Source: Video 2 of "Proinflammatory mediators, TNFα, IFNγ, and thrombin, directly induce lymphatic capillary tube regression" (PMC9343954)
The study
The authors culture human dermal lymphatic endothelial cells (LECs) in three-dimensional collagen or fibrin gels, in serum-free defined medium, and test how inflammatory mediators and drug combinations affect them.

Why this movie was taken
It is part of the basic description of the culture system, before any inflammatory mediator is added. LECs were suspended as single cells in a type I collagen gel (2.5 mg/ml) and fed medium with five factors (FGF-2, SCF, SDF-1α, IL-3 and an insulin-containing supplement) plus the drug mix FIST: forskolin and IBMX (raise cyclic AMP), SB239063 (inhibits p38 MAP kinase) and tubacin (inhibits HDAC6). Single panel, monochrome transmitted light with no fluorescent marker, ×10 objective; cells above and below the focal plane look blurred. The stated period is 0-48 h of culture, one image every 10 min, shown at 12 frames/s. No clock, label or scale bar is visible in the frames seen. The gel type is taken from the file number and legend; a companion movie uses fibrin.

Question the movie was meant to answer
How do the shape, position and arrangement of LECs in the gel change, if at all, over the first two days with FIST?

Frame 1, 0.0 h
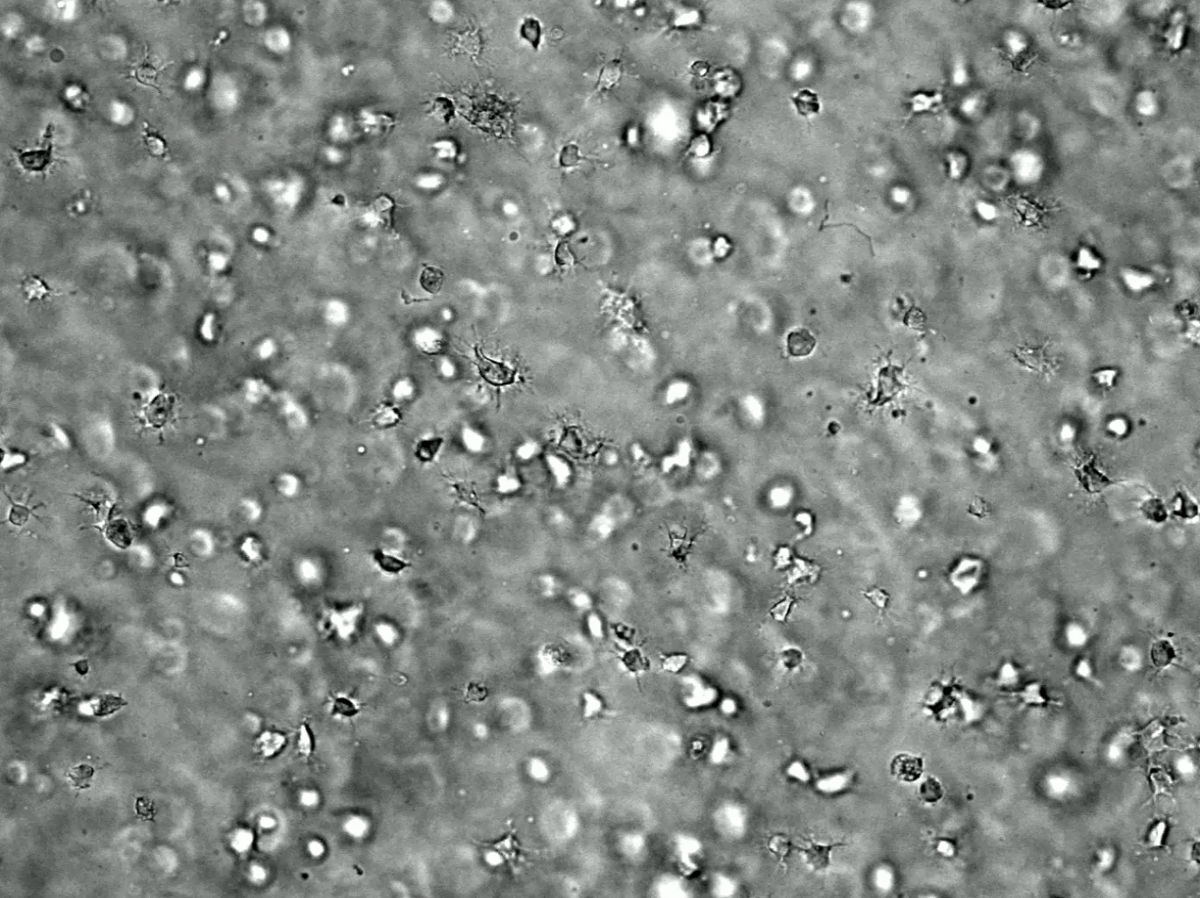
Lymphatic endothelial cells normally line lymphatic vessels as a thin sheet, joined by VE-cadherin junctions. Here they have been separated and embedded in fibrillar type I collagen, so each must grip fibres, probably through collagen-binding integrins, and push or digest its way through the mesh before it can meet neighbours and rebuild a multicellular structure. The five factors supply survival and motility signals. FIST should act inside the cell: in other endothelia, cyclic AMP lowers Rho-driven contractility and strengthens junctions, p38 inhibition dampens stress signalling, and HDAC6 inhibition preserves acetylated tubulin and so probably favours long, microtubule-supported extensions. The movie asks whether cells in this setting elongate, move and assemble over two days.

At the start the population is mostly solitary and scattered through the gel depth, with a few pairs and small clumps that may simply have been seeded together. The cells have already begun engaging the matrix: many in focus carry short, fine, branching spikes in all directions, while others remain compact and round. These spikes imply some attachment time before the first image. Few cells have a clear long axis, and no cords or network are present. Blurred cells cannot be scored for shape, and viability cannot be judged from one frame.

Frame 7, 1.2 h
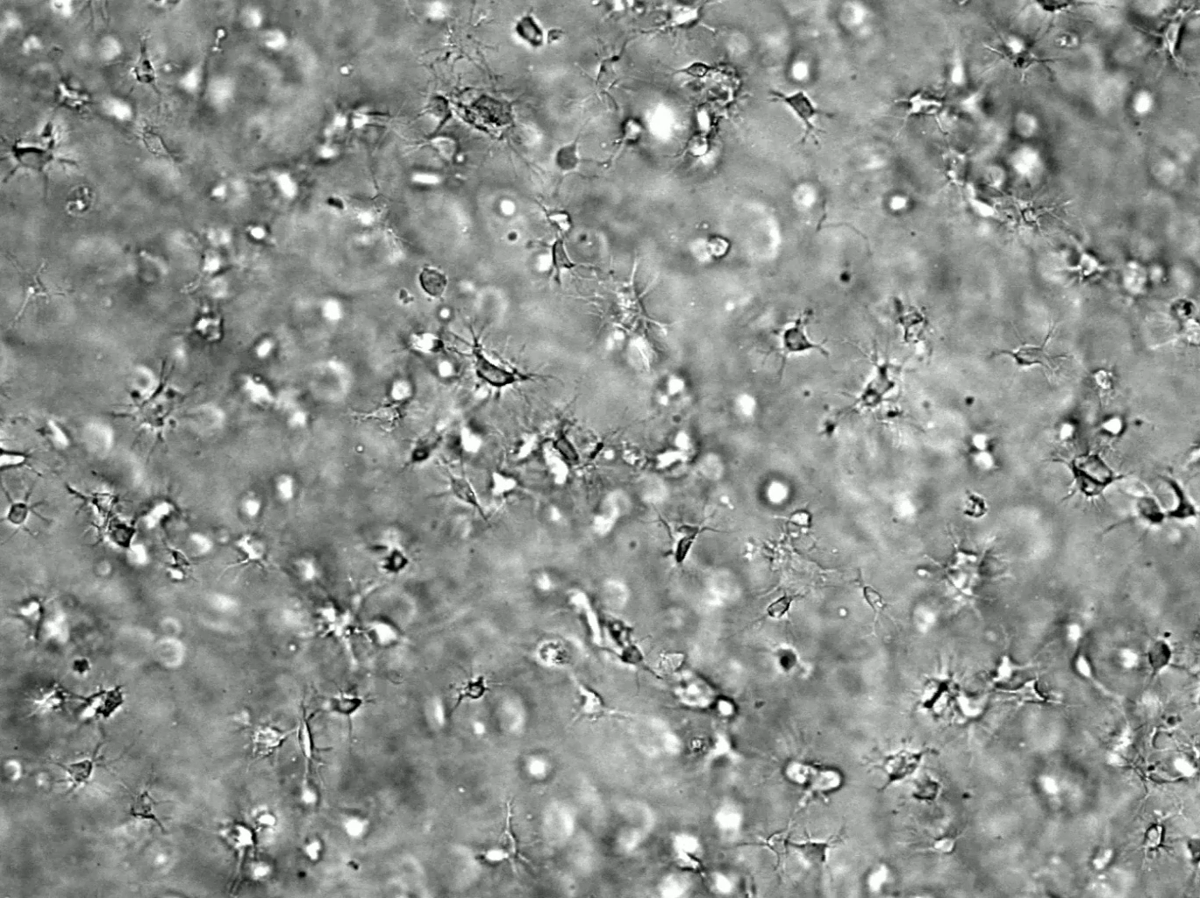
The LECs are moving from first attachment to active probing of the collagen, and for now they mostly spread in place rather than migrate. Cells that were compact and round have become star-shaped, while cells that already had short spikes now carry longer, branched processes, many of them at least a cell body's width long. Growth of this kind within about an hour fits actin-driven protrusions that stick to fibres and pull, probably with microtubules entering behind to stabilise them. Tubacin and cyclic AMP could favour this, but without an untreated comparison the movie cannot show it.

Most cells still extend in several directions, though a few now have one dominant process, the beginnings of a long axis. Cell bodies have shifted little, yet some close neighbours have met: one separate pair now touches, and a loose row has drawn into a short chain. Whether junctions have formed is not visible. A minority remain round, either slower to attach or not viable.

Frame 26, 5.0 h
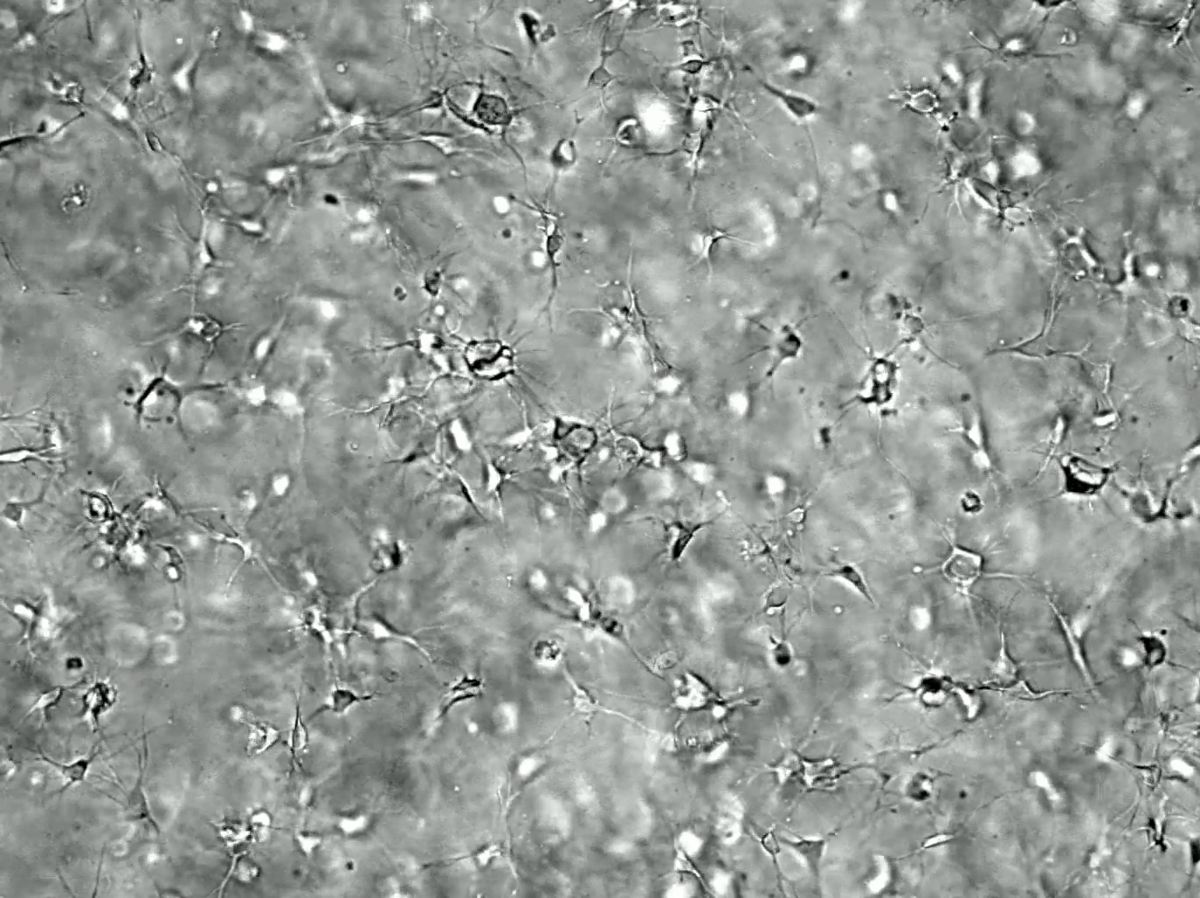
The LECs have moved from radial probing to longer-range reaching, and some are beginning to hollow out. Many short spikes have been replaced by fewer, longer, branched processes, several spanning multiple cell widths, and more cells are spindle-shaped or have one dominant extension. Selective stabilisation of well-anchored protrusions, with microtubules supporting them, would explain this. Neighbouring processes now meet or overlap, linking some cells into loose chains, although overlap in depth can mimic contact. Most bodies that can be followed have shifted little, so reaching still outpaces migration.

Several cells and small clusters have also acquired clear, sharply outlined compartments. In one cell below a spiky neighbour, the compartment appears by about 2.4–3.2 h and persists, arguing against a passing focus effect. In other endothelial collagen cultures, pinocytic vacuoles fuse into lumens, so these are probably large vacuoles or early lumens; without a marker, intracellular and intercellular spaces cannot be separated. Some cells remain round and unresponsive.

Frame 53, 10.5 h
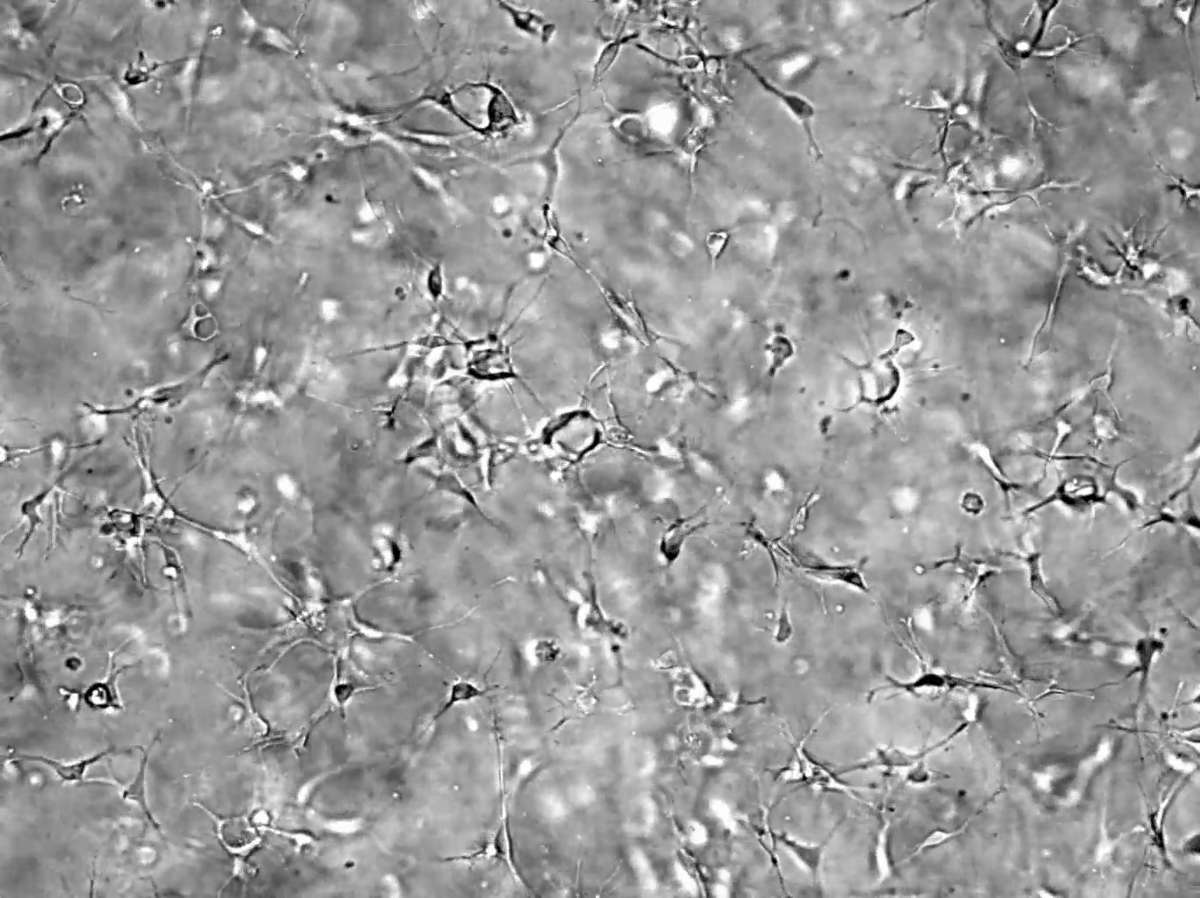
The LECs are now doing two things in parallel: enlarging fluid spaces and joining into short multicellular cords. In the central cluster, a textured compartment clears from about 7.7 h and becomes a larger, smooth-walled cavity. The large cell in the upper cluster, which already held a clear crescent at 5 h, enlarges it until its dense cytoplasm is pushed to one side. Continued vacuole fusion or fluid secretion could inflate these spaces, probably helped by the low contractility expected with cyclic AMP, but their continuity between cells remains unproven. Not all such spaces last: one isolated cell with a prominent clear compartment at 5 h is now branched without an obvious cavity.

Linking also advances. Two neighbours join through their extensions by about 7.7 h and stay aligned, and longer processes connect the lower-left clusters. Extension is reversible, though: one long-armed cell retracts by 6.9 h and later sends out fine spikes again, while another spindle cell rounds up, so stable contact may help some cells keep their shape.

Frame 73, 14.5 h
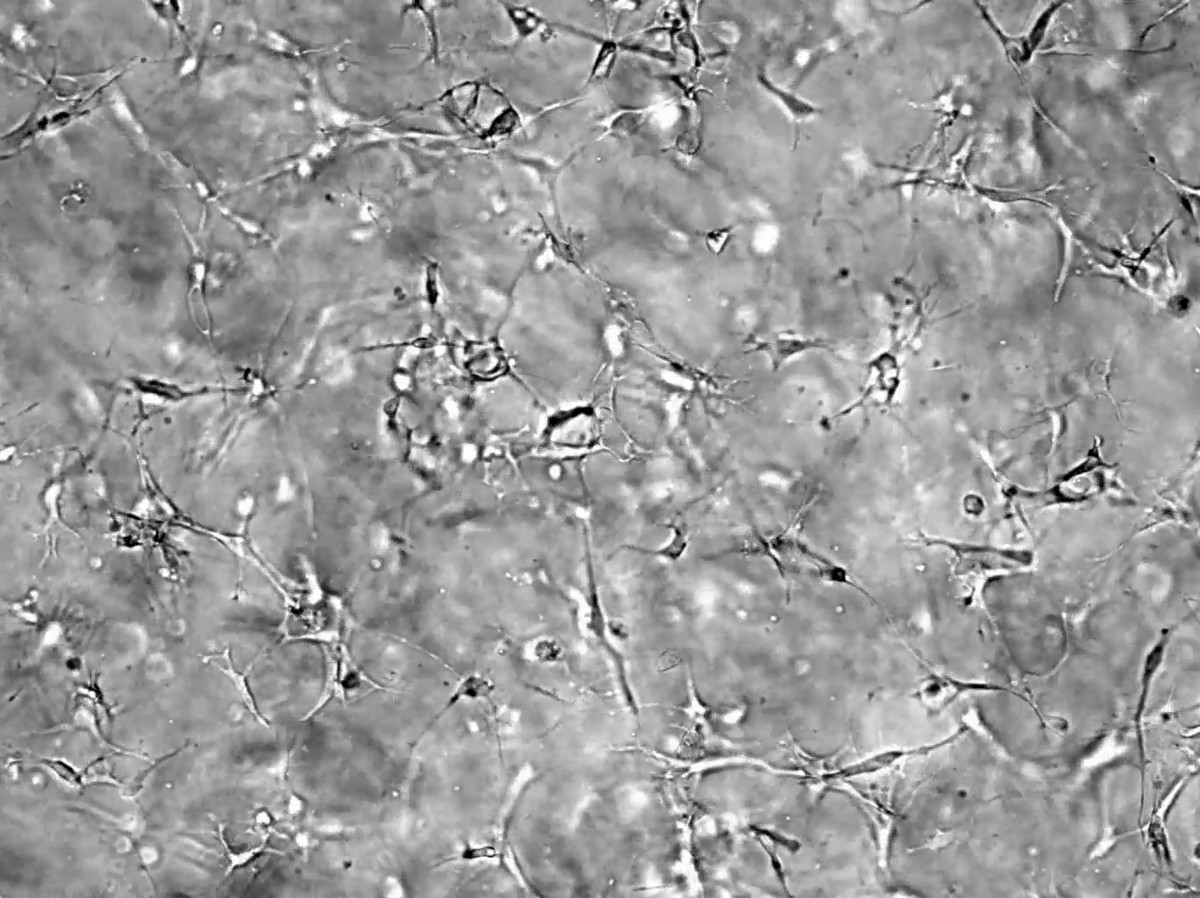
The LECs are shifting from scattered contacts to aligned, end-to-end arrangements, while their fluid spaces are being remodelled rather than simply growing. Below the centre, branched neighbours straighten into one long cord by about 13.9 h, and upper-right cells form a looser chain by 14.5 h. A cell below the central cavity stretches into a long spindle over 11.9–13.1 h. Tension along shared collagen fibres could guide this alignment, with microtubules supporting the long axis; the connecting cord between the lower-left clusters persists, consistent with contact stabilising shape.

The central cavity persists but changes outline, and strands now cross the large upper cavity, perhaps cytoplasmic bridges or folds of its wall. One small rounded compartment becomes a narrow loop by 11.9 h, whereas the ring-shaped cell at lower left loses its obvious cavity and becomes branched. Vacuole inflation is therefore reversible in some cells, and cavity formation does not yet amount to a continuous lumen along the cords.

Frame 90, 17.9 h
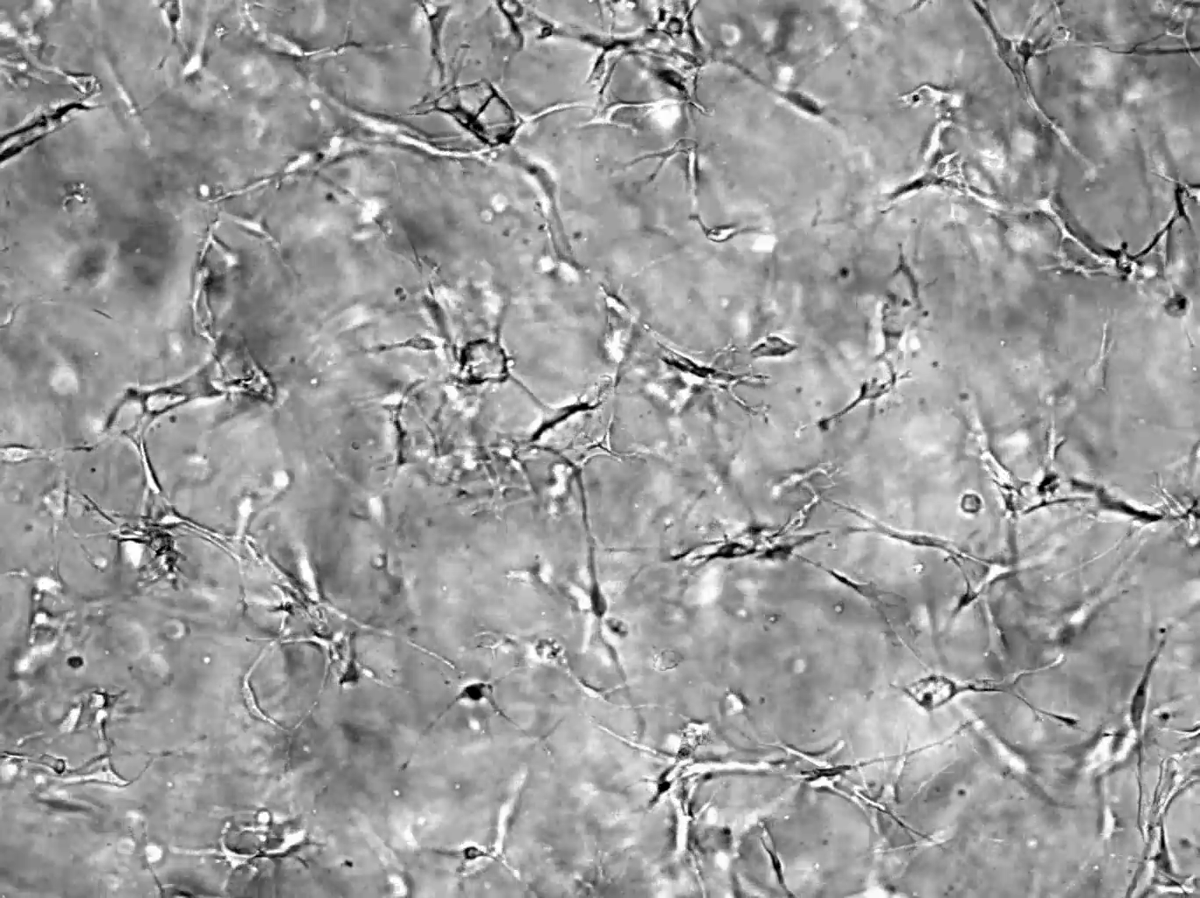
The LECs are now joining separate cords into a branched network. At upper left, the narrow looped cell extends downward and meets the horizontal cord by about 16.7–17.3 h. This bridges the strand from the large upper cavity to the lower-left clusters, with little displacement of the clusters themselves. A second strand runs from that cavity toward the centre, and its cells align end to end. Protrusions probably find partners along collagen tracks under tension, then persist where junctions form, though contact in depth cannot be confirmed for every link.

Fluid spaces are still being exchanged for elongation. The central cavity narrows by about 15.7 h and its cell becomes a slender spindle, so that cavity did not mature. Meanwhile a clear compartment opens in the horizontal cord by 15.1 h and persists, and another enlarges in a lower-right branched cell by 16.7 h. Spaces within a linked cord could be early lumen segments, but nothing yet shows a continuous tube.

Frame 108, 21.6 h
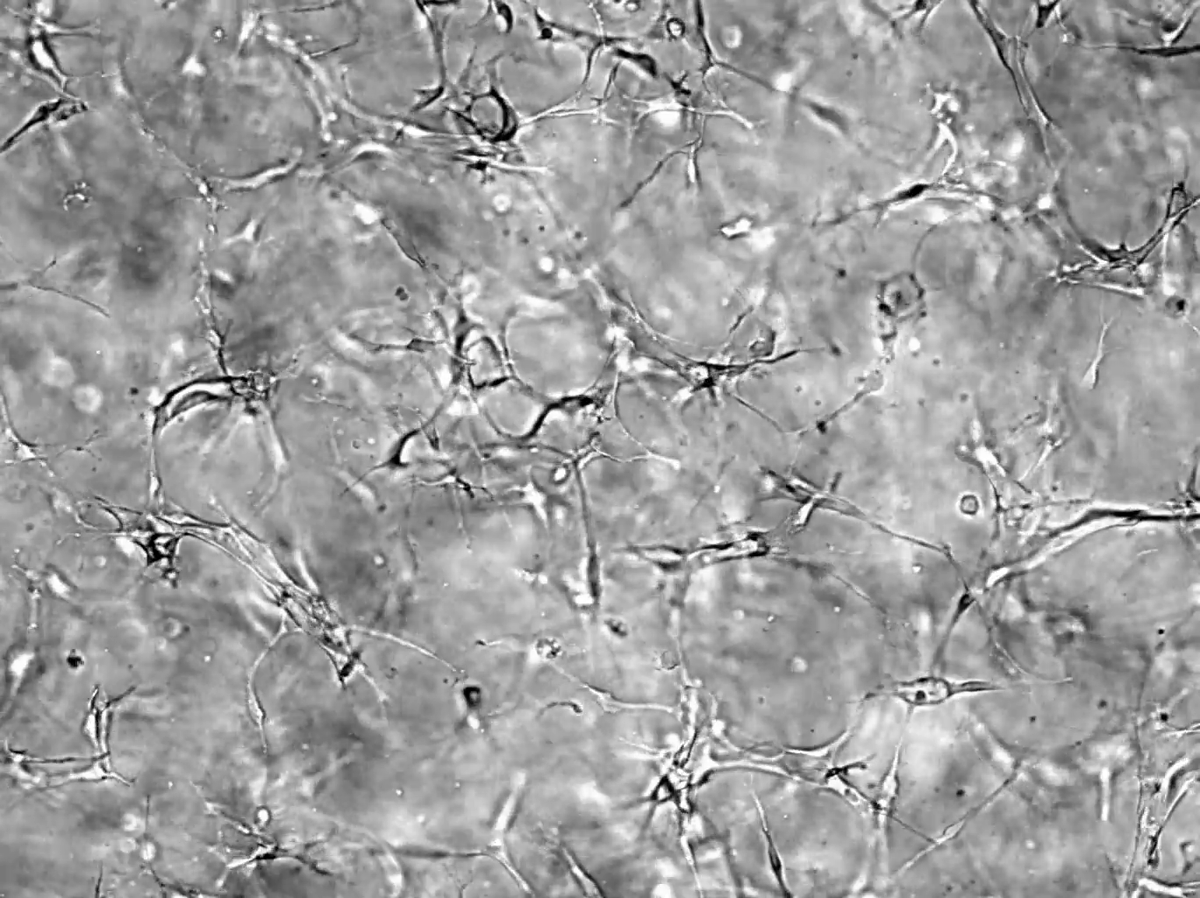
The LECs are consolidating the network, strengthening some links while others thin. On the right, the thick cord and its branched neighbour align into one smooth band by about 19.8–21.0 h, and a process then reaches down toward the vacuole-bearing cell. The lower-left strands draw into a closer bundle. Tension between linked cells, carried partly through collagen, would explain this straightening and bundling.

The upper-left bridge is less stable than it seemed: its cell mass shifts down toward the horizontal cord from about 19.2 h, leaving a thin, beaded strand by 21.6 h, probably a stretched tail or retraction fibre. The cord meanwhile becomes a dense arch. The diagonal strand from the upper cavity also fades, through thinning or movement out of focus.

Cavities keep being reshaped. The upper one loses its crossing strands and becomes a rounder loop, the central ring lengthens as its cell links to a neighbour by a curved arm, and the lower-right compartment persists but flattens as its cell becomes spindle-shaped. Cavity shape thus appears to follow cell tension, with no continuous lumen evident.

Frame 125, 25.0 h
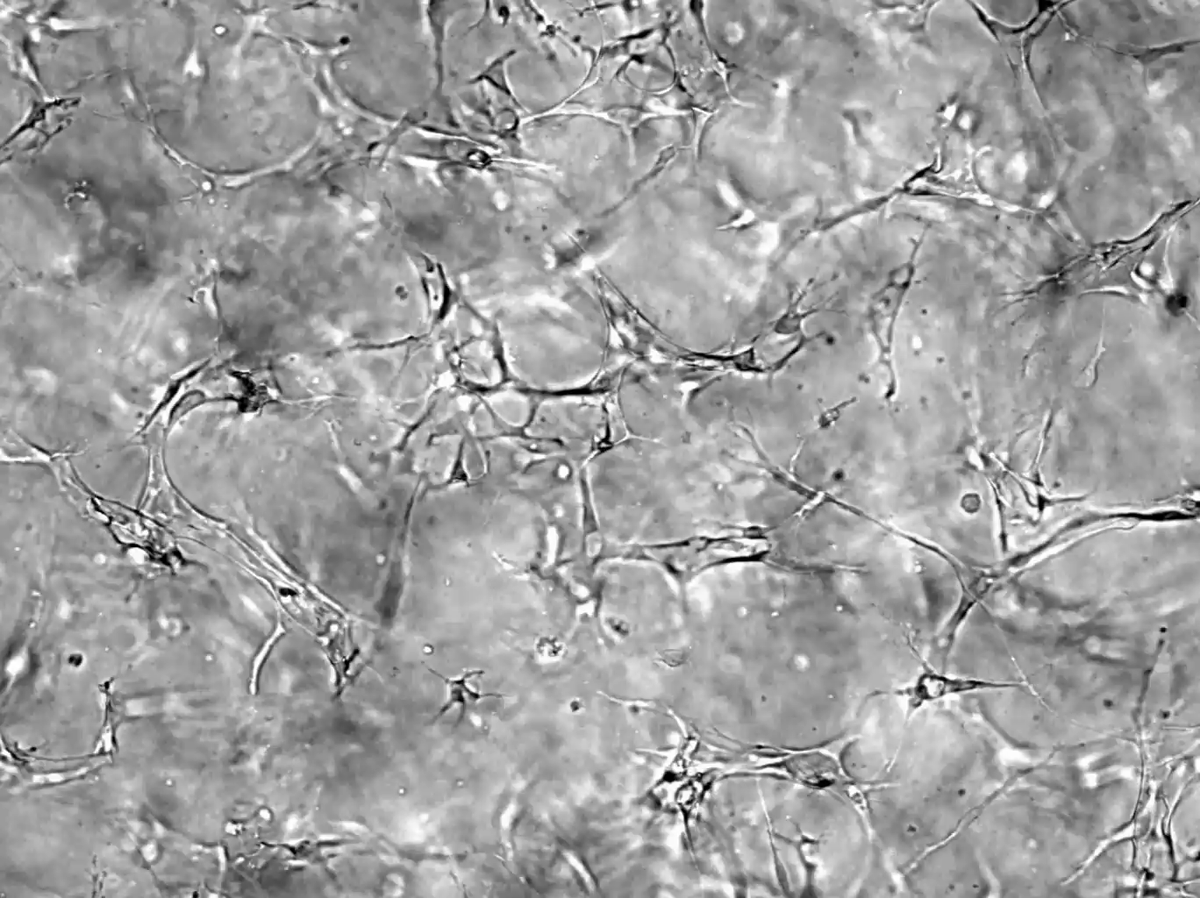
The LECs are tightening the network into closed meshes while pruning links that do not hold. In the centre, the vertical cell reaches the horizontal cord by 22.2 h and stays joined, and the curved arm straightens into a taut strand by 25.0 h, as expected if linked cells pull on one another and on collagen. The large rounded gaps they enclose are probably gel-filled spaces between cords, not lumens. At left, a process from outside the field joins the cord cluster by about 23.4 h, and fine strands from the dense arch extend toward the centre.

The upper-left bridge has failed: the upper part of its beaded strand is lost between about 22 and 23.4 h, leaving a stub above the arch, while the cells above it form a smooth arc. The upper cavity narrows from about 23.4 h until only a small round compartment remains beside branched strands, so it did not mature either. A new, dark-rimmed compartment opens in the cord just below it between about 24.2 and 25.0 h, perhaps by fresh vacuole fusion.

Cell rounding is reversible too. A cell beside the lower-left bundle had carried long processes since about 4 h, then withdrew them and was rounded by 21.6 h. It sends out spikes again from about 22.8 h and is star-shaped by 25.0 h, showing that round cells are not necessarily dead.

